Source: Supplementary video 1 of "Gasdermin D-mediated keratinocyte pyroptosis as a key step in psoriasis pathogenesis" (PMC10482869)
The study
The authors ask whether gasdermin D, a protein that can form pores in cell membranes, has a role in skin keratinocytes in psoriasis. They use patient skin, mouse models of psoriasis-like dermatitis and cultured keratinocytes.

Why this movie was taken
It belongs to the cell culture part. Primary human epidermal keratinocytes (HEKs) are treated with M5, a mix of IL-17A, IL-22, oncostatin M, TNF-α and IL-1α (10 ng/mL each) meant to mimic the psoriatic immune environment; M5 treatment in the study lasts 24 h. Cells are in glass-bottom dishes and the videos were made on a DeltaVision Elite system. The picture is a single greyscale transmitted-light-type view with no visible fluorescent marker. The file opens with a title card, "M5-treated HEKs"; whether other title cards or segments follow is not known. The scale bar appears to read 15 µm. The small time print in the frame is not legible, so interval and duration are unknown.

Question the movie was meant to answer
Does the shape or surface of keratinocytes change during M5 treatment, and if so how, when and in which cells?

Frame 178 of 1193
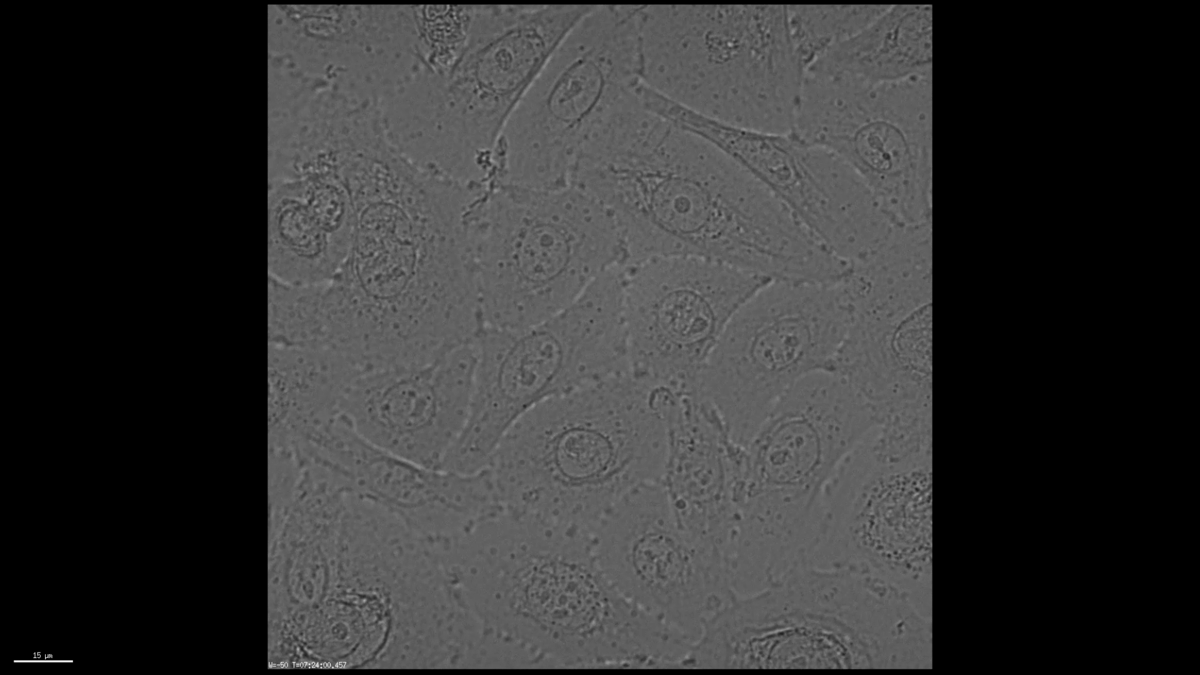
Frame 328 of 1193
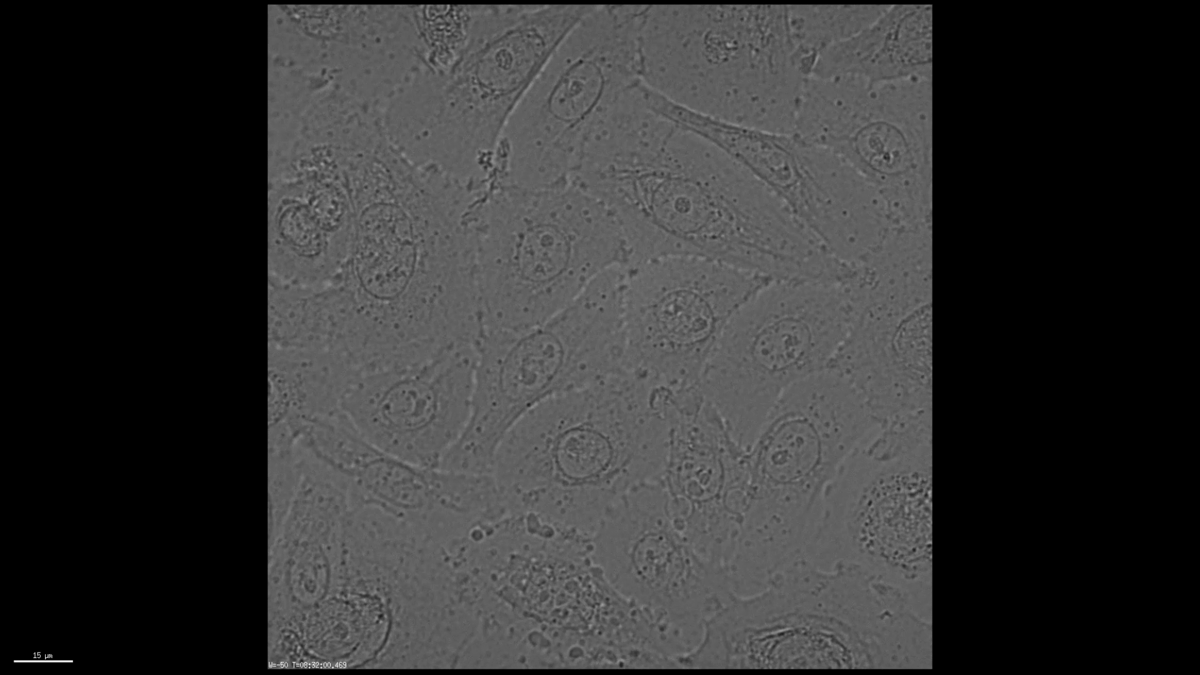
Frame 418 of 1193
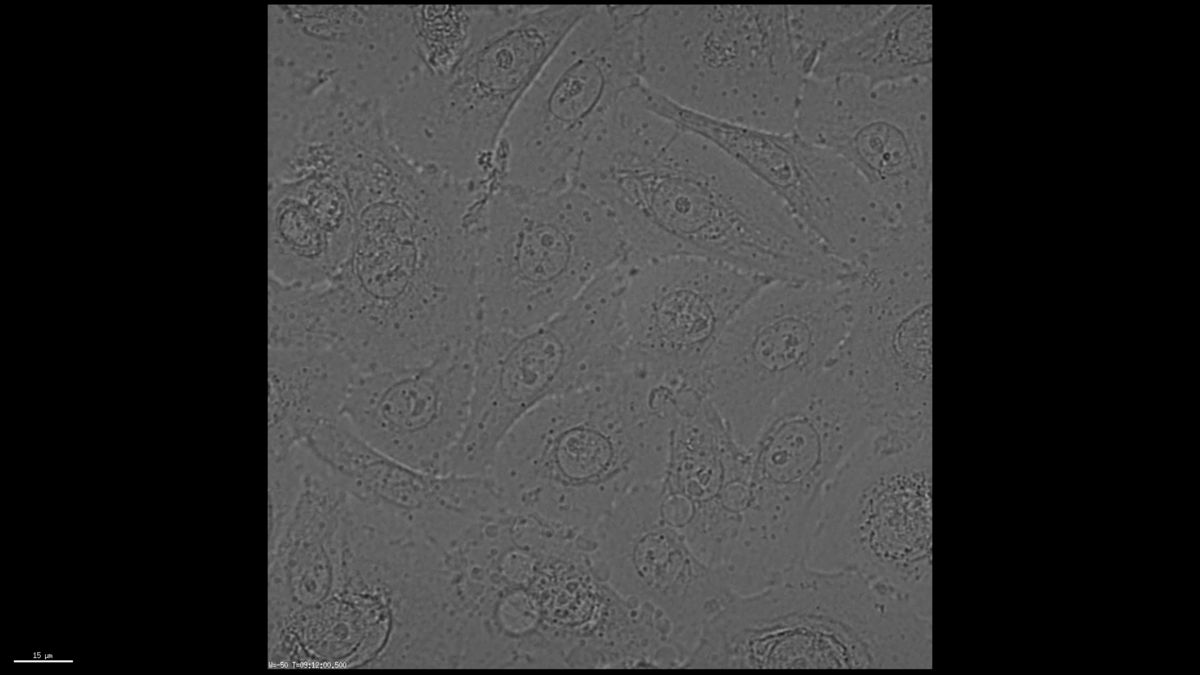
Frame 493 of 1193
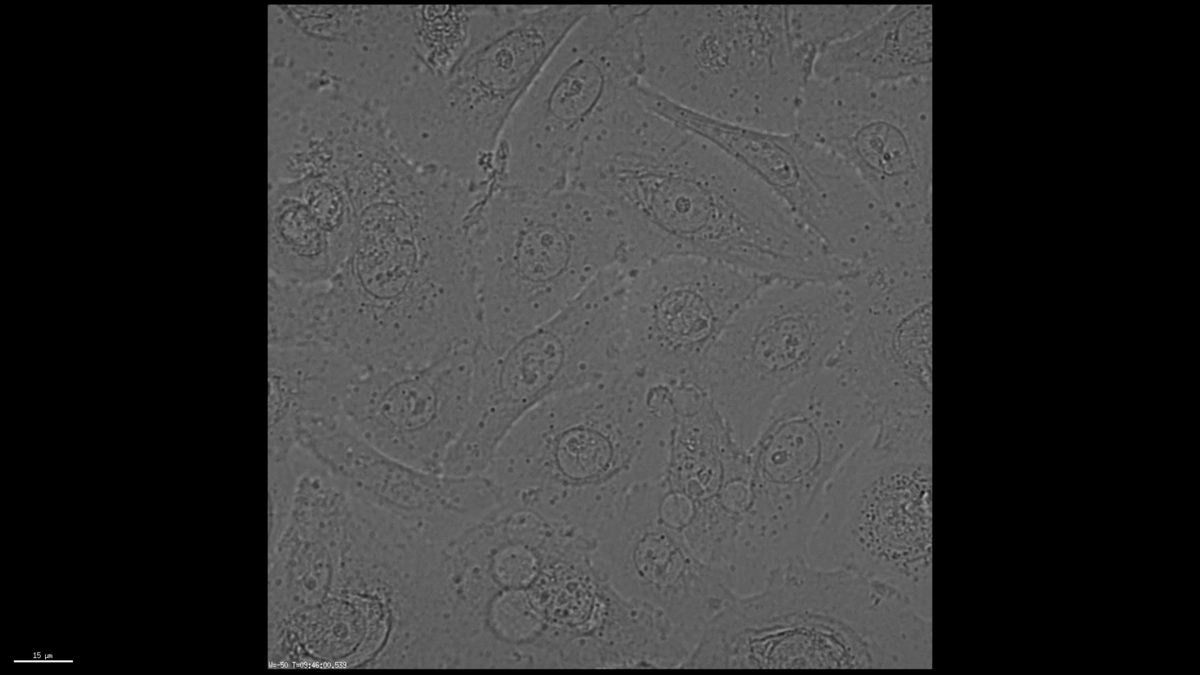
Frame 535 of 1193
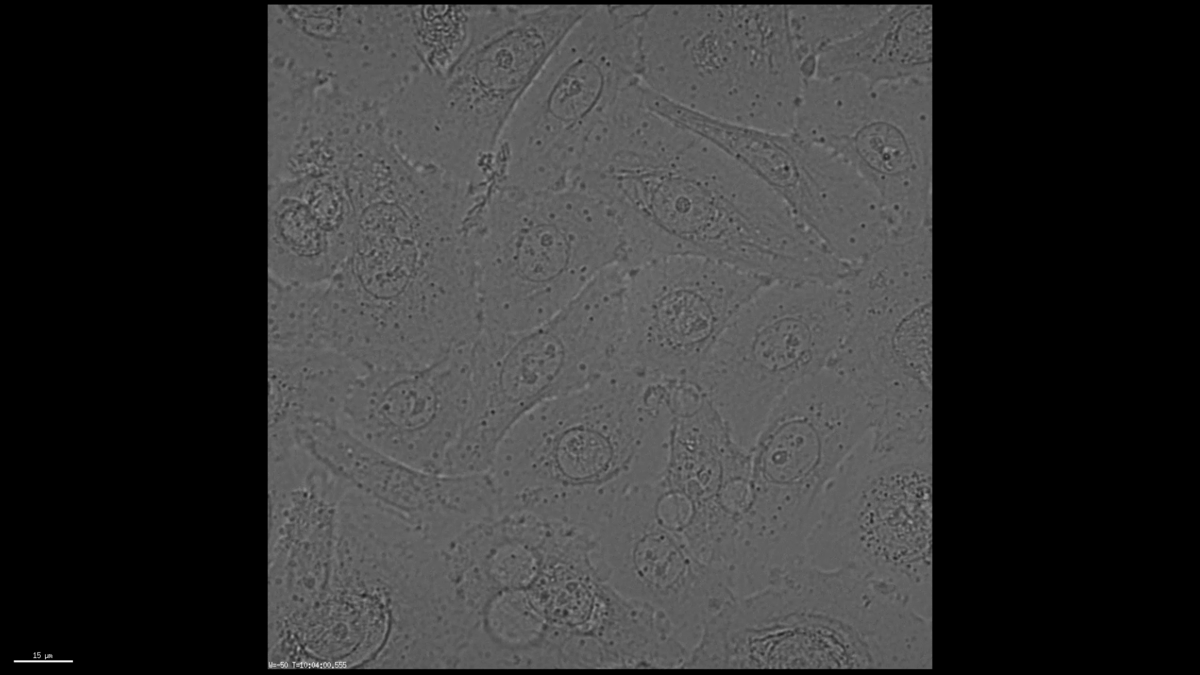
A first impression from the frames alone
Injury looks contiguous at three foci, with delays from minutes to hours. Seen: the narrow cell and its lower granular neighbour precede the cell between them and then the central group; the third cell precedes its spindle neighbour; and the compact bodies change (about 783) shortly before the nearby edge cell balloons (about 829-841). Several other neighbours do not balloon. Inference: local signals, ion or second-messenger passage through junctions, or mechanical loosening of borders may raise local risk. Shared differentiation state or chance could produce the same pattern in one field.

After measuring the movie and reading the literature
Dying skin cells: side by side, perhaps coincidence
In a sheet of inflamed skin cells 11 of 29 cells changed, some beside each other, but only one of three reported neighbour orders held at both stages checked, and two movies give no reliable sign that one dying cell raises its neighbour's risk.

What is missing comes first: there is no untreated movie, no blocker, no single-cell injury and no blinded scoring, so no cause can be assigned.

Keratinocytes given the psoriasis-like mix M5 do change one after another. The clock reads 06:33 to 14:58, about 27 s per frame. Of 29 cell bodies, 11 turn granular, fade or round, and 10 of those balloon or bleb. Registration is steady. A global jump at frames 169-171 makes the first cell's onset less exact.

Only one of the three reported orders holds at both stages. In the first focus the narrow and lower granular cells go first, but the cell between them follows about four and a half hours later and the central group about five. In the second, the third cell balloons before its spindle neighbour, yet both begin together. In the third, contraction of the compact bodies was compared with ballooning of the edge cell. Like for like, the edge cell is granular as the bodies start to contract, and balloons before they bleb.

Does an affected neighbour raise risk? On Delaunay neighbours, pair counts and time gaps match permutation. Against my reading, the exposed rate is raised on contacts I drew knowing the outcome: 2.8 for first change (p 0.03), 5.0 for ballooning (p about 0.01), and 2.7 on one Delaunay graph (p 0.04). Without uncertain contacts, 4 rather than 7 of 11 first changes count as exposed and p rises to 0.31 and 0.14; shuffling times alone gives 0.07 and 0.19. The PI movie, with dye entry in 65 cells and 12-13 new events, shows a ratio of 0.78-0.92. It is sparser and sampled every 20 min. The test usually catches a tenfold effect but only about half of threefold ones.

So strong local spread is unlikely in these two fields, and modest spread cannot be judged. Chance or shared cell state is enough (inference).

The paper reports swelling, bubbles and PI uptake; I saw no neighbour analysis in the passages, Fig. 2 or Fig. 6. The Fig. S1 image stayed unopened because calls ran out. Bystander spread is known from vesicle-carried gasdermin pores and contact-dependent ferroptosis. "Not real" refers to the claimed contiguous, directional pattern, not the deaths; it is a judgement, with a modest effect left at 10%.

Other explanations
1. Local neighbour-to-neighbour injury (junctions, vesicles, IL-1, ATP, border tension), about 20%. For: near-synchronous touching pairs (H/J, H/I, C/D, F/G) and nominal p on hand-drawn contacts. Against: depends on which contacts are counted; 0 of 1 other movie shows it; O touches three affected cells and is spared. Simultaneous change fits a common cause at least as well (inference). Mechanism untested.

2. Shared differentiation, clone or size state, included in the 75%. For: some cells look different beforehand (granular B; compact F). Untested; no marker in either movie.

3. Imaging, focus or phototoxic artefact, about 5%. For: no untreated movie; a global jump at frames 169-171 lies at A's scored onset, so A's onset frame is less secure. Against: registration steady; A's blebs grow afterwards; PI enters cells in the sister movie.

4. Stage-mixing by the first reader. Shown for focus 3, partly for focus 2.

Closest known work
Nearest opened: PMC12916272 (opened), commentary on work from Rathinam's group: pyroptotic cells kill bystanders through vesicles carrying gasdermin D pores. Same: pyroptosis spreading to other cells. Differs: contact-independent, shown by experiment, not M5 keratinocytes. The primary paper was not found. Left as new: only whether this happens among M5-treated keratinocytes, which these movies do not show.
PMC11947162 (passages read): ferroptosis spreads between touching cells, with clustering statistics. Same question; different death mode, controlled induction.
PMC10482869 (passages and figures): same movie, no neighbour order in what I saw.
PMC11639682 (abstract only): ferroptotic waves at about 5.5 um/min; hours-long gaps here do not resemble that (inference).
PMC10863161 (abstract only): connexin32 gap junctions and pyroptosis in kidney injury; same proposed route, different tissue.

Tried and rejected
Join counts, time gaps and earlier-neighbour counts on two Delaunay cut-offs, with and without compact cells, two stages: null. Exposure-adjusted ratio on three graphs: positive only on some; fragile. PI onset at thresholds 6, 8, 10: broad order kept, with faint cells shifting; tests run at 6 and 10 only, null. PI within-island and times-only permutations: null, from only 1-5 neighbour pairs. PI limits: 20 min steps, focus or brightness jumps at frames 235, 245 and 351, sparser cells, later window. Constant-speed wave rejected as explanation: hours-long gaps, skipped neighbours. Not testable: blockers, clone identity, untreated cells, blinded scoring.

